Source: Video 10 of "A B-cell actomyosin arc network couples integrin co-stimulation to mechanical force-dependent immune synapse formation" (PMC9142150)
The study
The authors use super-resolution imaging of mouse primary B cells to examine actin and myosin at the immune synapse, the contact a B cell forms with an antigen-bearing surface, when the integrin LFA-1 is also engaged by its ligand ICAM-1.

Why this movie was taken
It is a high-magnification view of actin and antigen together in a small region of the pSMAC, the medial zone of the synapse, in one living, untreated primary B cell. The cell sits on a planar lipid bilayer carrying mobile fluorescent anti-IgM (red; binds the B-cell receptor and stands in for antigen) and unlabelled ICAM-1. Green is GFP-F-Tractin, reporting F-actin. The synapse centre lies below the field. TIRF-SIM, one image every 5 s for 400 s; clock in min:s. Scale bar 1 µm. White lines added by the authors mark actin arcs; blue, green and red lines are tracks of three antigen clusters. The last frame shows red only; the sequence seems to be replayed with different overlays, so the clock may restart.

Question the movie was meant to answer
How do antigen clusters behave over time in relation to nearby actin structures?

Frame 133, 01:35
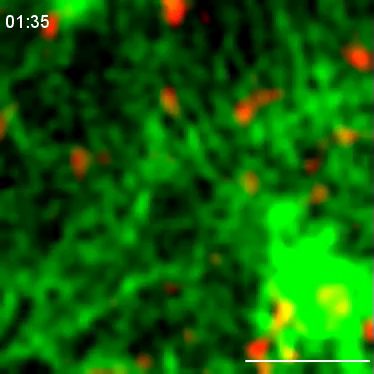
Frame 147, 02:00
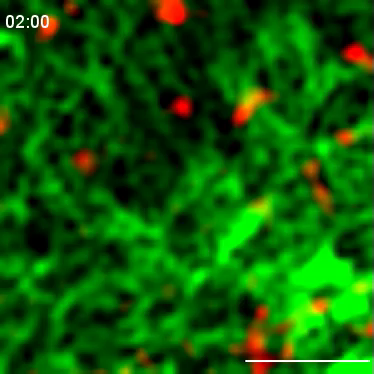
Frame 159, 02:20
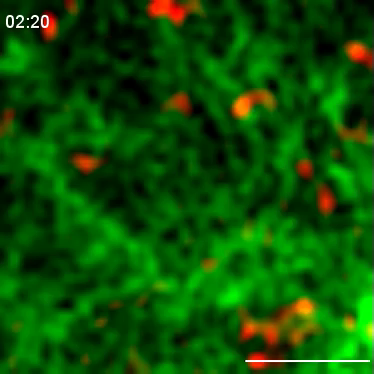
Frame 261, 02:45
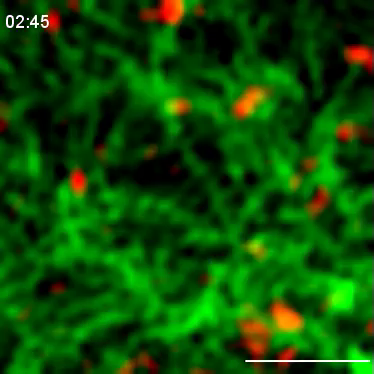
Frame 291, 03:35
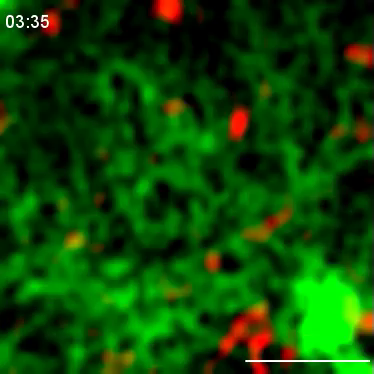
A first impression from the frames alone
A receptor cluster enters one spot and stays there for over 4 minutes, where an earlier cluster had turned. Seen: a small cluster shifts sideways into this spot by about 01:45. It then stays within roughly 0.1 µm to the end, dimming and brightening, while the actin flows inward, slides sideways, stalls and recovers around it. In the replay, the track of the earlier, mobile central cluster has its sharp early kink (about 00:15-00:30) at nearly the same place. Inference: this may be a fixed trapping site rather than a weakly coupled cluster. It could be an immobile bilayer defect, a stable adhesion or a membrane-cortex anchor. If so, part of the 'selective coupling' is pinning from below, not slippage from actin. Chance coincidence of the two positions is possible.

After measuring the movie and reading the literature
One receptor cluster stays put in flowing actin
In one living B cell, one small antigen-receptor cluster moved in, stopped, and stayed within about 70 nm of one point for five minutes while the actin network streamed past it; the movie cannot show what holds it, or that the spot had trapped an earlier cluster.

B cells gather antigen by moving receptor clusters inward with flowing actin. The source paper argues that actomyosin arcs sweep clusters across the pSMAC, that stalls occur where no arc touches, and that slippage is rare. One cluster in Video 10 does not fit. What holds it cannot be tested: no movie shows lipid, ICAM-1, integrin or force. This is one cluster in one cell.

The observation holds. A small anti-IgM cluster comes inward, waits about 45 s, moves 150 nm, and for 60 of 60 time points (01:45-06:40) stays within 68 nm of one point. Its 15 nm/min outward drift almost vanishes relative to two other fixed clusters (0.5 nm/min radially), so it is most simply frame drift. A third reference was discarded because the clock overlaps it. Actin around the site flows inward at about 8-13 nm/s, with weak correlation peaks but visible streaks. The blue cluster, tracked identically, travels micrometres. The replay repeats the same data.

Lack of actin does not explain the stop. The blue cluster moves faster when local actin is high (r 0.38, above all circular shifts). The pinned cluster does not (r -0.03), and shows no inward motion in 25 steps with strong local actin. Its mean local enrichment, 1.21, exceeds nearly all shifted positions, although actin within 200 nm is ordinary. I infer that it is held, with 75-80% confidence; complete slippage remains possible.

The anchor is open. In Video 12, 35 antigen spots far from the cell centre, 6 of them beyond 4.8 µm, stay fixed for five minutes, so immobile antigen occurs on these bilayers. Yet the site here was nearly dark before the cluster arrived, and an adhesion or cortical anchor would look the same.

The claim that the spot caught an earlier cluster is not established. That cluster passed about 74 nm away, slowed and turned, but did not stop. Random points lie within 100 nm of an early turn 5% of the time; points already on a track lie within 75 nm of one 25% of the time. Occupancy maps agree modestly above chance.

The source does not report this cluster in the passages and figures I examined, and its path-length speed would score it 0.30 µm/min, not zero. Actin slipping past retained clusters is known from engineered barriers in T cells. What is left as new is one spontaneous B-cell example. Tracking many clusters over lipid and ICAM-1 images would decide.

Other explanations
(1) Weak frictional coupling or slippage without an anchor, 15-20%. For: the source describes slippage; actin near the site is ordinary by the 200 nm measure; the elongated cluster (actin ratio 0.96) also lagged, then moved 498 nm. Against: no inward motion in 25 high-actin steps, though this cluster had moved inward before.

(2) A trap re-used by successive clusters (first reader's idea), 15-20%. Against, first: the earlier cluster did not stop (1 of 1 pass); 25% of positions already on a track lie within 75 nm of a turn; 61% of the upper band lies within 64 nm of early red signal. Of two other late dwell sites one is 75 nm and one 618 nm from an early turn. For: only 5% of random points lie within 100 nm of an early turn (site: 88 nm); early and late occupancy agree better than most shifts (0.2-4% of shifts as high with the site, 0.7-6% without). Some early turns may belong to the same cluster. Post hoc.

(3) Artefact, under 5%: present in both passes, arrives by visible movement, peak not saturated. Not a fixed pixel, since the site was nearly dark before.

(4) A local actin focus as anchor: compatible with the mean enrichment, but the ratio swings 0.1-2.2 and the kymograph shows passing streaks.

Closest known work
PMC2912367 (opened in passages; nearest): TCR clusters retained by engineered barriers in a supported bilayer while actin slows, passes and recovers. Same: immobile cluster, actin slipping by. Differs: T cell, deliberate barriers, no integrin ligand. Left as new: one spontaneous example in a B cell with ICAM-1, no barrier made.
PMC9142150 (source, opened in passages): slippage and stalls of one mobile cluster.
PMC6591008 (opened in passages): B-cell antigen clusters move with actin; both become relatively immobile when Arp2/3 is inhibited. Here actin keeps flowing.
PMC12993941 (opened in passages): immobilised ICAM-1 disrupts actin flow and TCR centralisation, a global effect.
PMC12936205 (opened in passages): about 40% of motile primary T-cell clusters move outward; searching it for 'stationary' and 'immobile' found nothing.
PMC6624021 (abstract only): molecular clutch of LAT condensates.

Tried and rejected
Re-use of the site: unproven. Red dimming as actin passes: detrended r -0.25, 6% of circular shifts as low, not claimed. Upper-left reference cluster: dropped because the clock overlaps it (replaced by 39). Fast jitter as evidence of a common frame: uncorrelated, rejected. Automated Video 9 tracks: about 250 spots per frame, identity swaps likely, not counted. Missing actin as the reason for stopping: not supported.

